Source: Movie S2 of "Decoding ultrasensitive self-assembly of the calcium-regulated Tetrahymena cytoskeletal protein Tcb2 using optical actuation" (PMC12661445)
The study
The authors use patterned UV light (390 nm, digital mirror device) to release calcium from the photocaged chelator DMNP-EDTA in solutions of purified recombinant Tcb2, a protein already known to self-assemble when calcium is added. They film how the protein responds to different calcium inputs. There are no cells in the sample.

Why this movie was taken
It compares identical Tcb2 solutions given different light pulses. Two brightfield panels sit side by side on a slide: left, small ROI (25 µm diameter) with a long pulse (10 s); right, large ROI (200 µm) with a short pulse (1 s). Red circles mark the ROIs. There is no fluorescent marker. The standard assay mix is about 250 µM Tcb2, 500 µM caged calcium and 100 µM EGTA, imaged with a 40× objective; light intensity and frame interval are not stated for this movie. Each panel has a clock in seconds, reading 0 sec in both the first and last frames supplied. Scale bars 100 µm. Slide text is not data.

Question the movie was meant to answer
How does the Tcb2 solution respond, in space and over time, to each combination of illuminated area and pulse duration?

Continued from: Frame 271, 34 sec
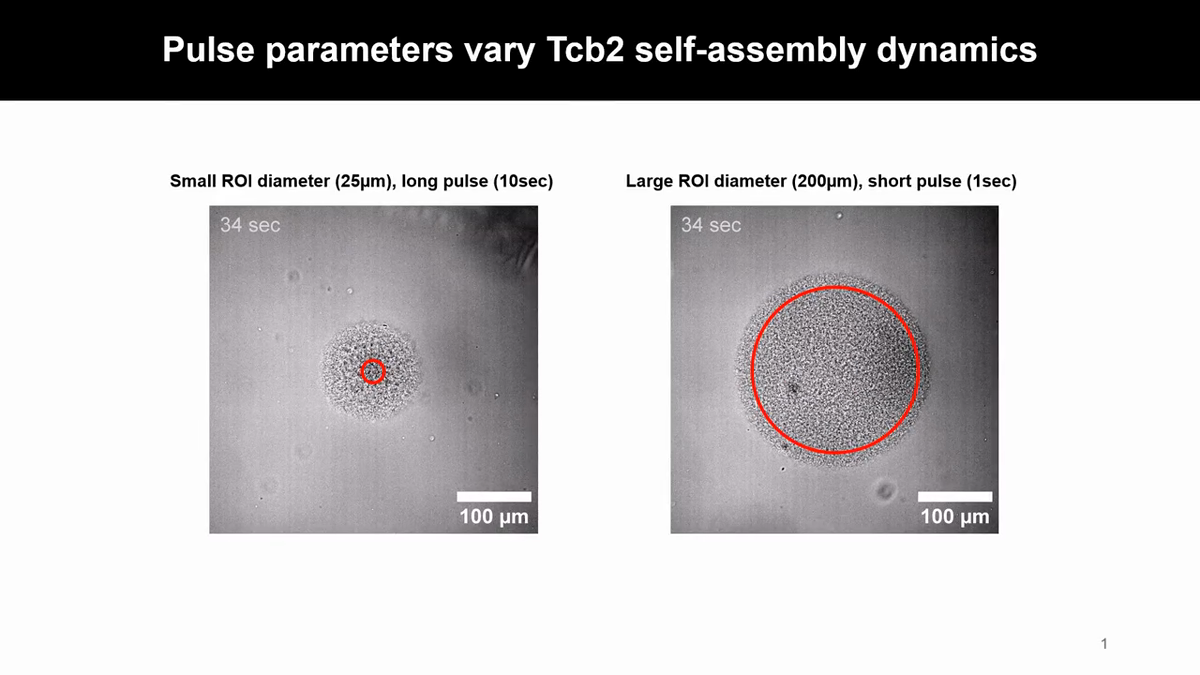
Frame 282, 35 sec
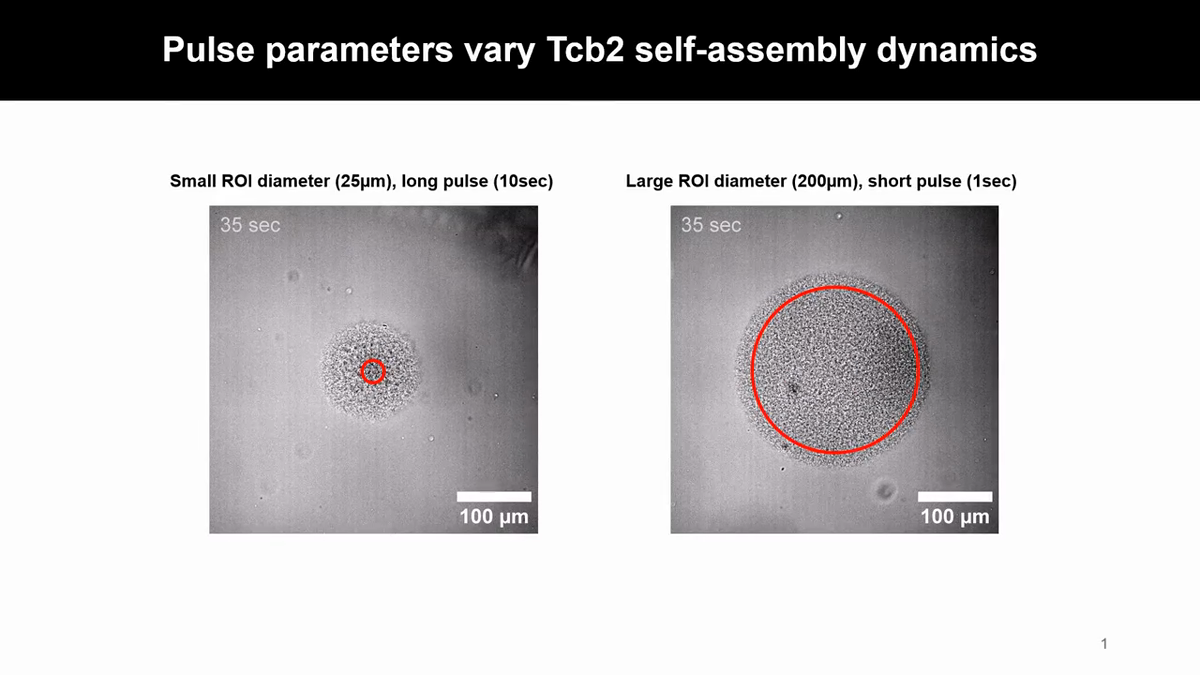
Tcb2 does not visibly change further in either sample over this second, which is too short for the slow edge loss to show. The small assembly remains a faded disc with a darker core of clumps around the former source, about 25 s after its light went off. The wide assembly keeps a nearly intact interior inside a paler rim.

The small structure was built during 10 s of release and has now been thinning from its edge for longer than that without disappearing. Tcb2 therefore comes apart far more slowly than it assembles, probably because its EF-hands hold calcium while buffers draw it away, or because the assembled contacts are slow to separate.

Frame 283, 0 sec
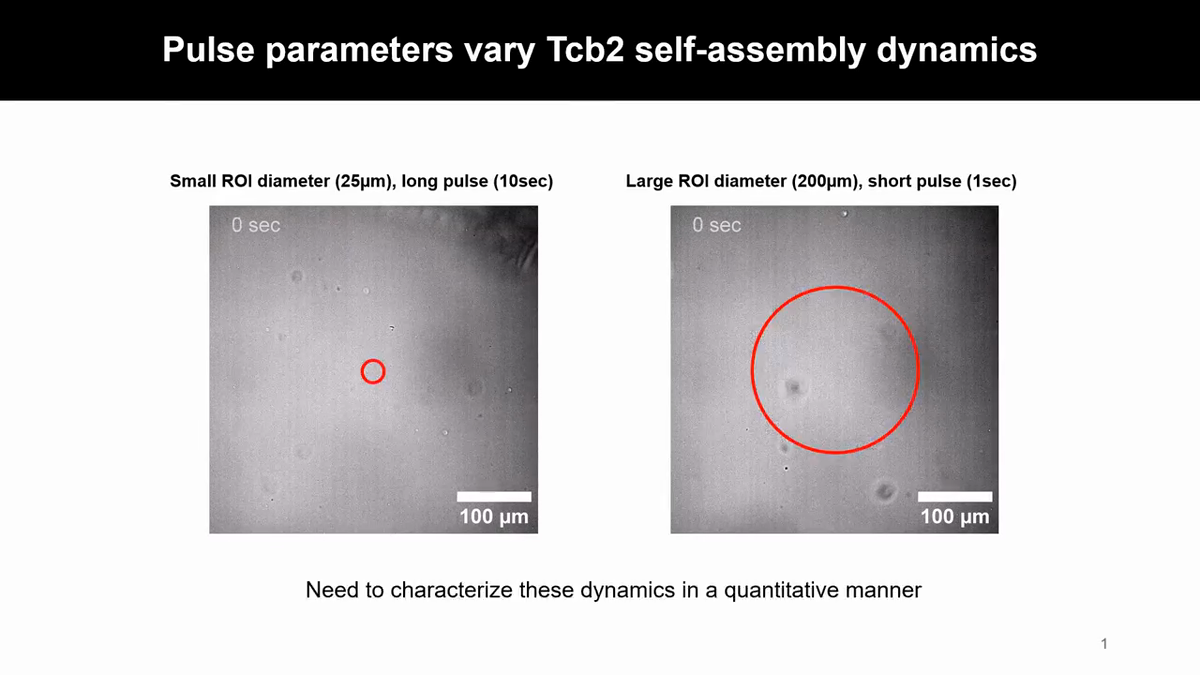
Tcb2 has not suddenly disassembled here: both clocks have returned from 35 to 0 sec and both solutions are again clear, so this is the movie's starting state shown again. Complete reversal was not observed. At the last timed view, about 25 s and 34 s after their pulses, both assemblies were still present, fading from their edges.

Comparing start with end, sustained release from the small spot built Tcb2 over roughly twenty to thirty times the lit area, whereas the brief pulse filled the wide disc almost at once and extended it by only about 40%. Calcium supply and transport probably explain this difference, although dose and duration also varied.

Free specks around the small target are back where they began, which exposes a slow drift of up to about 20 µm in one direction during the recording. The assembly shifted only a few micrometres the same way, so Tcb2 probably forms a cohesive network that resists the flow or holds to the glass.

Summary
Tcb2 apparently stays soluble while DMNP-EDTA holds its calcium. UV cleaves this cage, and calcium that exceeds EGTA's buffering probably loads Tcb2's EF-hands and triggers assembly. At 0 sec both solutions are clear, and both pulses begin together. Within about a second, fine grain fills the wide disc and a thin ring surrounds the small spot. The wide rim then spreads for a few seconds and essentially stops by about 8 s, at roughly 260 µm across.

The small source stays lit until 10 s. Around it, assembly grows evenly from about 60 µm across at 2 s to 130 µm at 10 s, slowing as diffusion-limited spread should. Just behind the front, clumps creep slightly inward, so the young network probably contracts. In the dark it gains about 10 µm more in diameter within roughly 2 s, then stops at about 140 µm. From about 12 s both assemblies fade from the outside in. By 35 s the small one's outer ring keeps about a third of its peak darkening and the wide rim about half, while both interiors keep most of theirs. The final clear view is the movie's start shown again, not reversal.

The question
The movie answers this clearly in description but only partly in cause. The broad, brief pulse makes Tcb2 assemble across the disc almost at once, with a narrow rim beyond it (1–8 s). The small, sustained pulse drives an expanding front that outgrows its source roughly twenty- to thirty-fold in area and stops soon after light-off (1–12 s). Loss follows in both, starting at the edges (12–35 s).

Area and duration change together, so their separate effects cannot be assigned. Each condition is shown once, calcium is not measured, and glare hides the wide disc's first second and the small centre until 10 s. The outlines also measure slightly larger than their labels against the scale bars, so area ratios are approximate. In the paper's movie of EF-hand mutants, the EF4 mutant shows the same glare but no grain, which supports reading the glare as pulse light and the grain as Tcb2 whose assembly needs EF-hand function.

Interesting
1. Tcb2 forms coarser, darker clumps near the sustained source than in the wide disc (8 and 10 s). Higher calcium dose could promote bundling or recruitment of more protein. The difference is fairly clear, its cause uncertain. Labelled Tcb2 imaged at matched doses and ages, with focus controlled, would test this.

2. While the small source is on, clumps behind the front move inward at about 0.1–0.3 µm/s, and the moving zone travels outward with the front (4–10 s). This stops within about 3 s of light-off, and the inner clumps then creep slightly outward. Related work describes the same sequence under sustained uncaging and attributes it to calcium-bound Tcb2 shortening, then relaxing (PMC13035854). The wide interior does not converge. Confidence is moderate, because the total movement is only about 1 µm. Embedded beads at higher magnification would test it.

3. Assembly takes about a second, but loss takes tens of seconds and begins at the edges (12–35 s). Calcium may leave the periphery first, with Tcb2 contacts then separating slowly. In related work, networks made by a 1 s flash mostly dissolved within 29 s of darkness (PMC13035854), so the wide disc's durable interior may reflect its size or a different dose. The pattern is clear, its cause inferred. A calcium indicator with labelled Tcb2, and discs of several sizes at one dose, would separate calcium loss from slow exchange.

